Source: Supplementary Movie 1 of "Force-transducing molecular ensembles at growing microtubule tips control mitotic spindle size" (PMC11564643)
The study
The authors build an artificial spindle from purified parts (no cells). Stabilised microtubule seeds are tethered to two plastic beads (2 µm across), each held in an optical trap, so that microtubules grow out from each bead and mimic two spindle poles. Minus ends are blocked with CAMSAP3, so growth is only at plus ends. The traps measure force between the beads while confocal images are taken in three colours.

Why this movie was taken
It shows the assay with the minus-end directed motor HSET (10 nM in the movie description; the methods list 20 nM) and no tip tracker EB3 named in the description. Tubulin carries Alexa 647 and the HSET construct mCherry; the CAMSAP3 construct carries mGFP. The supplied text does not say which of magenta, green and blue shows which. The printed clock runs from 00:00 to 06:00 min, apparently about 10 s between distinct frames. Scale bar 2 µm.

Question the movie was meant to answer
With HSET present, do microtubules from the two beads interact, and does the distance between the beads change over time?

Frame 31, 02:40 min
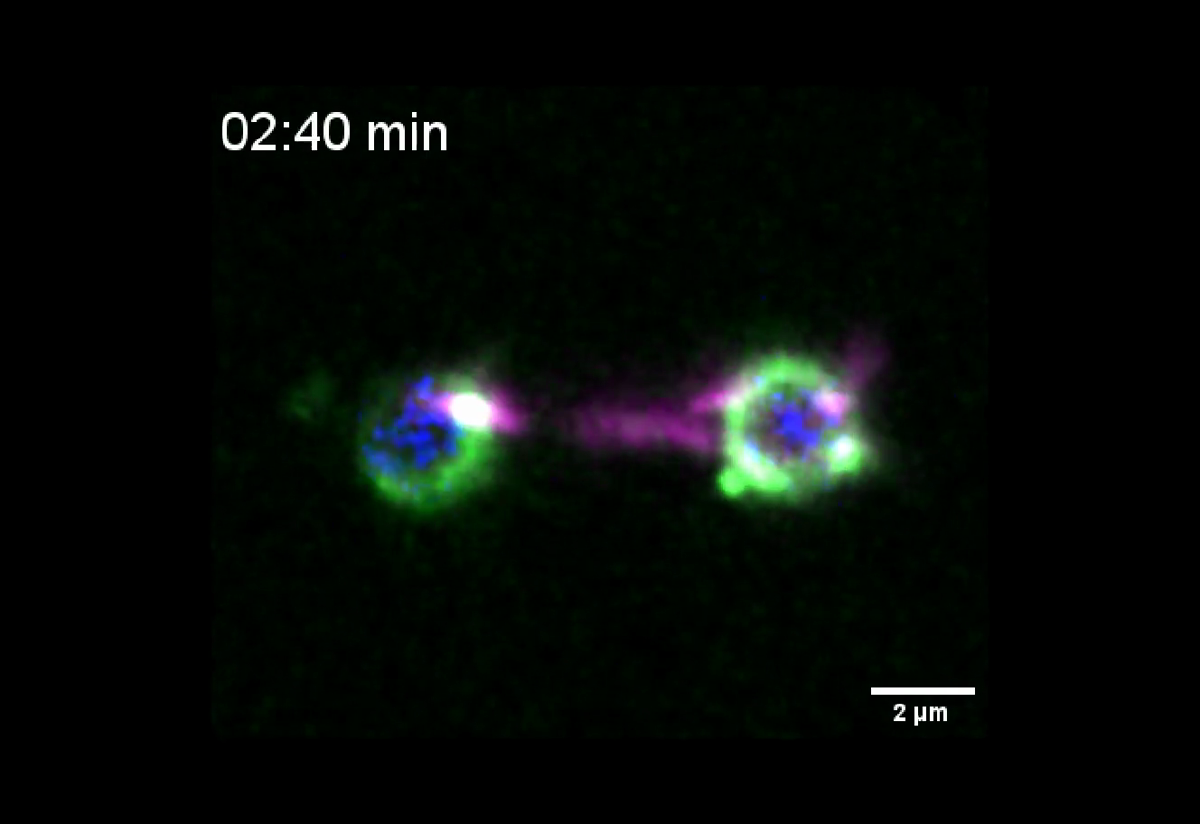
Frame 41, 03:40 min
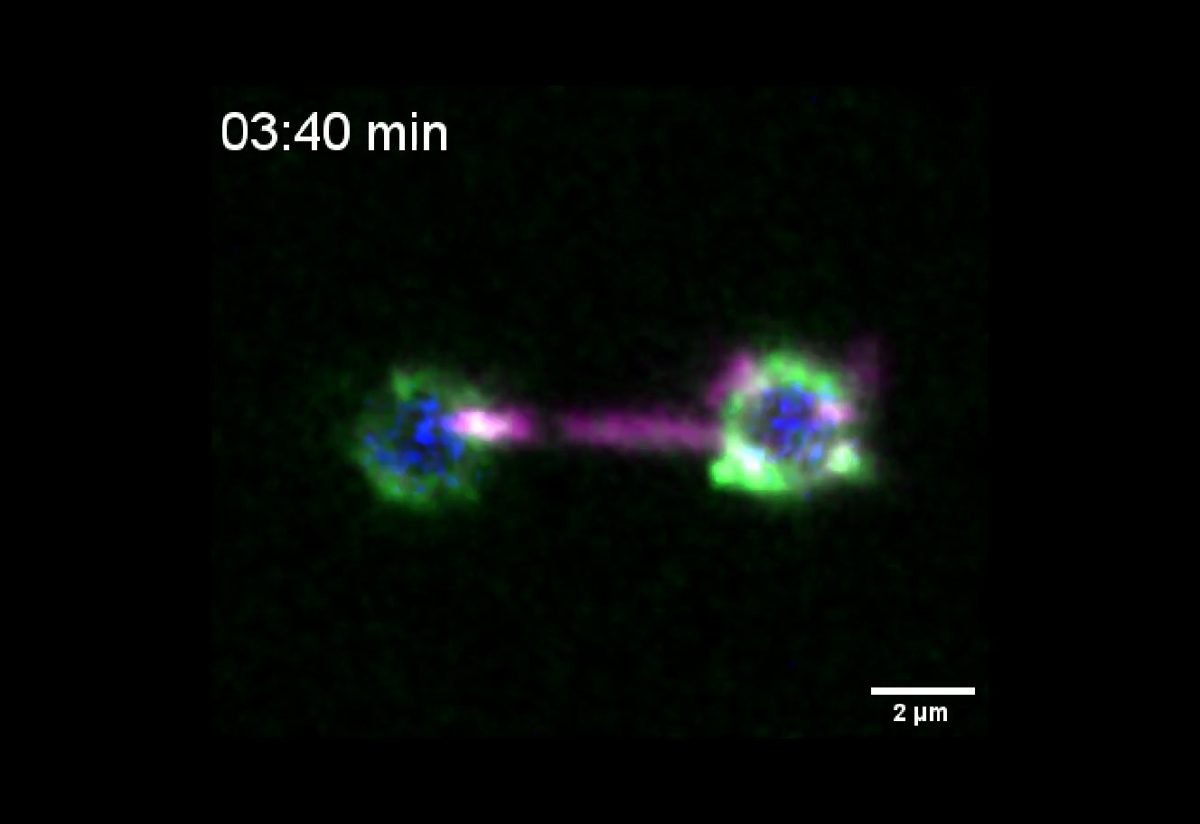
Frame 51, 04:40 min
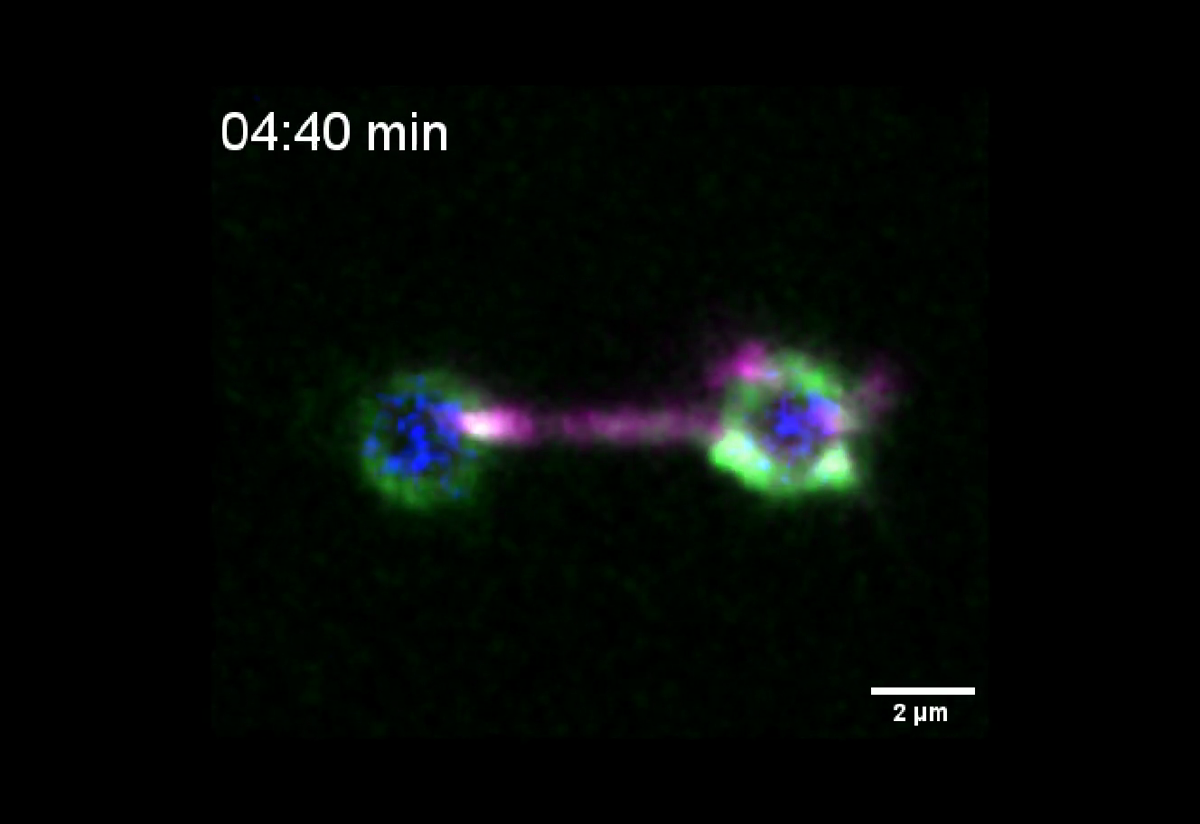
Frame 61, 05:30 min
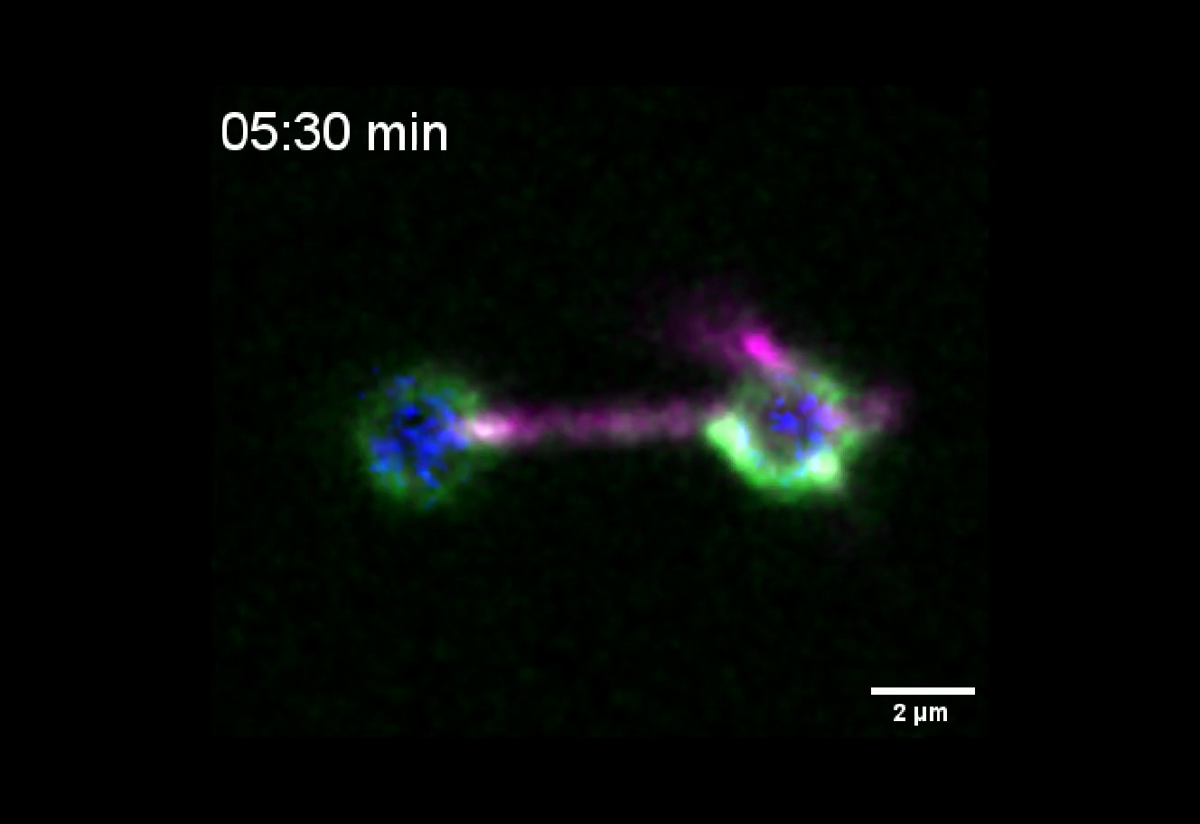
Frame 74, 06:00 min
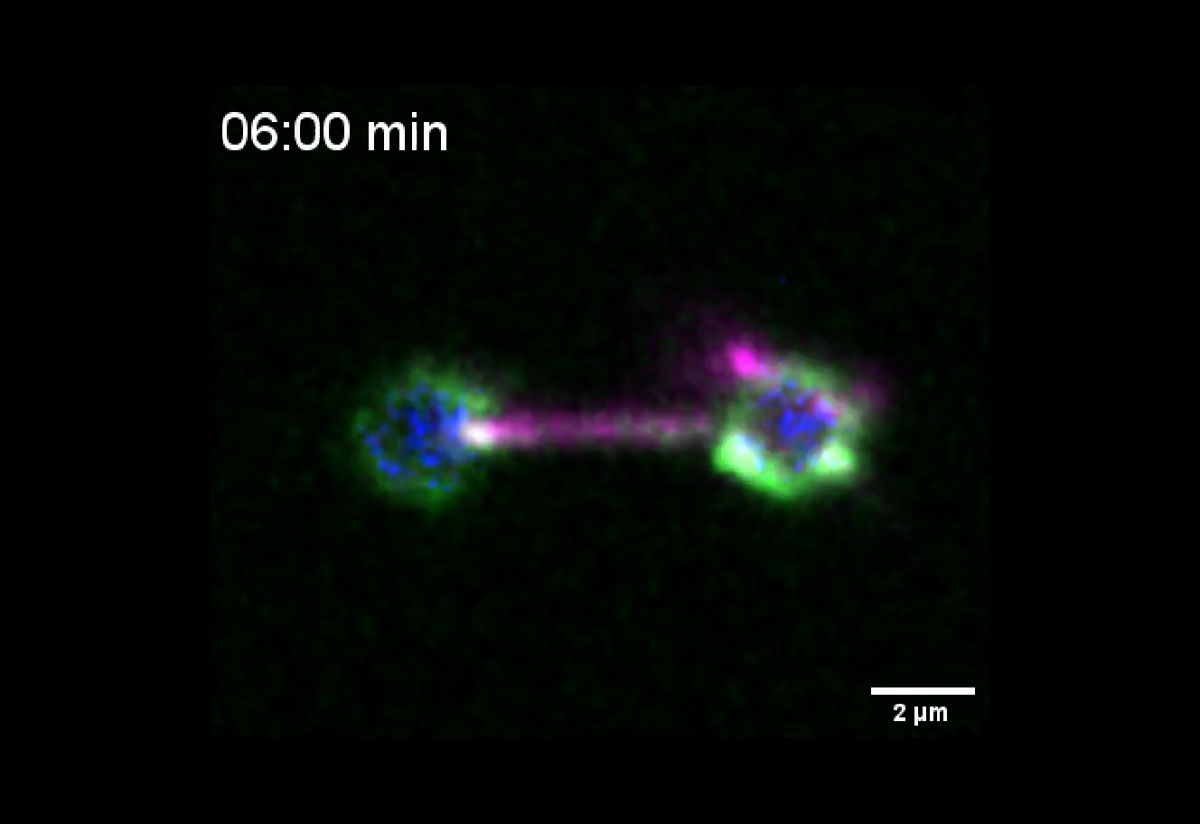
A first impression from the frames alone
A trapped pole winds up slowly and then partly recoils while its microtubule link survives. From about 02:30 to 05:50 the first bead's coat patches and fibres turn together in one direction by roughly 45° (earlier measurement). Between 05:50 and 06:00 they turn back by about 20°. The bundle root moves less than the coat and the link stays continuous. It is known that a single-beam trap holds a bead's position but exerts little torque on a sphere, so off-centre pull by an HSET-linked bundle could appear as rotation when spacing stays near 7 µm. My inference is that motor work goes partly into torque, stored in bent filaments or tethers and released when one crosslink slips. A distance or axial-force readout alone could miss this. Thermal rotation, flow or bead asymmetry could give the same run of turns, and there is only one recoil.

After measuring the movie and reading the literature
Trapped artificial spindle pole turns, then springs back
In one recording of an artificial spindle, a laser-held bead joined to its partner by microtubules turned slowly by about 42 degrees and then turned back by half within ten seconds, while the distance between the beads did not measurably change; why it turned is not established.

What is not shown comes first. There is no movie of beads without motor or without a link throughout, and no force trace for this recording, so the cause of the turn is untested. The one mechanical test I could run in Movie 1 failed: the side on which the link passes the bead centre predicts the next turn in 8 of 17 steps, which is chance.

What is seen is solid for one bead. The right-hand bead carries two bright coat patches and a fibre on its far side. For 150 s its orientation stays within 2.5 degrees (SD). It leaves that range at 200 s, reaches 42 degrees clockwise at 05:50, and comes back by 21.5 degrees in the final 10 s interval. Three landmarks agree, so a rigid body turns. Bead spacing stays at 7.0-7.1 um. There is one recoil, at one time point.

Before the turn, at 02:30-02:50, the bridge switches from a shoulder bundle to a lower, thinner one. The coat patch near that bundle is then carried onto the line between the beads. In the last image the bundle's end seems to have left the patch, but the brightness dip is modest, 0.78 of the link against 0.89-0.99 before. Whether the link survived intact is undecided.

Movie 3, with EB3 added, shows a related but different event. As a kinked link straightens, both beads turn the way off-centre tension predicts. When the link is lost, the left bead's coat swings by about 70 degrees in one frame. Later slow drift of the right bead goes the wrong way for tension. Movie 10 could not be measured. So the same pattern repeats in 0 of 2 movies and a related one in 1 of 2.

I favour, at about even odds, a bundle that shifts the bead's preferred orientation, with relaxation when an attachment changes. Drift of a bead held by the trap on a lumpy coat, and flow on side filaments, remain open. A free bead would turn about 100 degrees in 10 s, so these are restrained, yet the Movie 3 bead stays steady after release, so the taut link is not the only restraint. Drag on the slow turn is below thermal energy, so 'winding' need not mean stored motor work.

The paper reports force build-up ending in abrupt drops, in distance and force only; its simulations also plot distance. Bead orientation was not found in the parts inspected. The nearest opened paper describes filaments pivoted into alignment at fission-yeast poles. What remains new is one imaged bead, and a practical caution that orientation goes unrecorded in this assay.

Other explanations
Slow drift of a confined bead, unrelated to link load (20%): for, the Movie 1 lever test is at chance, and the Movie 3 left bead stays steady (SD about 5 deg) after release, so something other than a taut link, such as trap torque on a lumpy coat or an unseen filament, also orients beads. Against, random-sign or resampled baseline steps reach 42 deg in only about 0.1% of runs; but the window was chosen after seeing the trace, and the step of -21.5 deg needs its own cause.
Fluid flow on side filaments (15%): against, Methods say flow was switched off. For, at release in Movie 3 filaments of both beads swing upward together, and in Movie 1 the growing shoulder fibre could act as a vane. Not excluded.
Pushing by growing filaments (6%): would fit the late lever sign, but the link stays straight (residual 1-3 px) and the paper finds no pushing or buckling with HSET alone.
Out-of-plane tilt as the whole effect (5%): three landmarks give the same angle.
Helical kinesin-14 torque (2%): would roll the bead about the bundle axis, not turn it in the image plane.
Free rotational diffusion (2%): a free 1 um radius sphere would turn about 100 deg rms in 10 s against 3 deg seen. This also weakens the first reader's premise that the trap leaves orientation free.

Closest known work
Nearest opened: PMC6533735 (passages read). In fission yeast, crosslinkers and motors exert torque that pivots pole-anchored microtubules into antiparallel alignment. Same: force away from the pole rotates a pole-attached element into line. Differs: cells, Cut7, the filament pivots rather than the pole body turning, no recoil in the passages read.
PMC7244531 (passages read): kinesin-14 Ncd drives helical motion and torque that coils microtubules. Same: kinesin-14 overlap with torque. Differs: torque about the filament axis, no trapped pole.
Abstracts only: PMC7612066 (isotropic trapped spheres are free to spin), PMC13671685 (computed traps confine the orientation of non-spherical cells), PMC13384491 and PMC9926277 (vertical loads matter in bead assays).
Turning of off-centre-loaded beads in dumbbell traps is recalled general knowledge; checks found no open paper, so it is a lead only.
Left as new: direct images of a microtubule-linked pole bead turning in plane and turning back at unchanged spacing (one bead).

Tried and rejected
Gap-filling correlation as evidence: rho 0.92 raw, gone after detrending or differencing.
Simple in-plane off-centre tension as full cause in Movie 1: sign agreement 8 of 17, wrong late sign.
Claim of a clear link-root break at 360 s: only a dip to 0.78; the earlier minimum signal was 71 against 76-90 at 310-350 s.
Left bead of Movie 1: correlation falls to 0.76-0.8 as its bright root changes; not used.
Movie 10: correlations mostly 0.5-0.7 with jumps of 80-90 deg; rejected.
Movie 3 whole-bead tracking might follow filaments, so it was redone on coat only; the jump remained, though left-bead coat correlations are modest (0.55-0.84 against the linked reference).
First spacing estimate used a wrong scale (75 px/um); corrected to 52.
Repeated frames were removed.

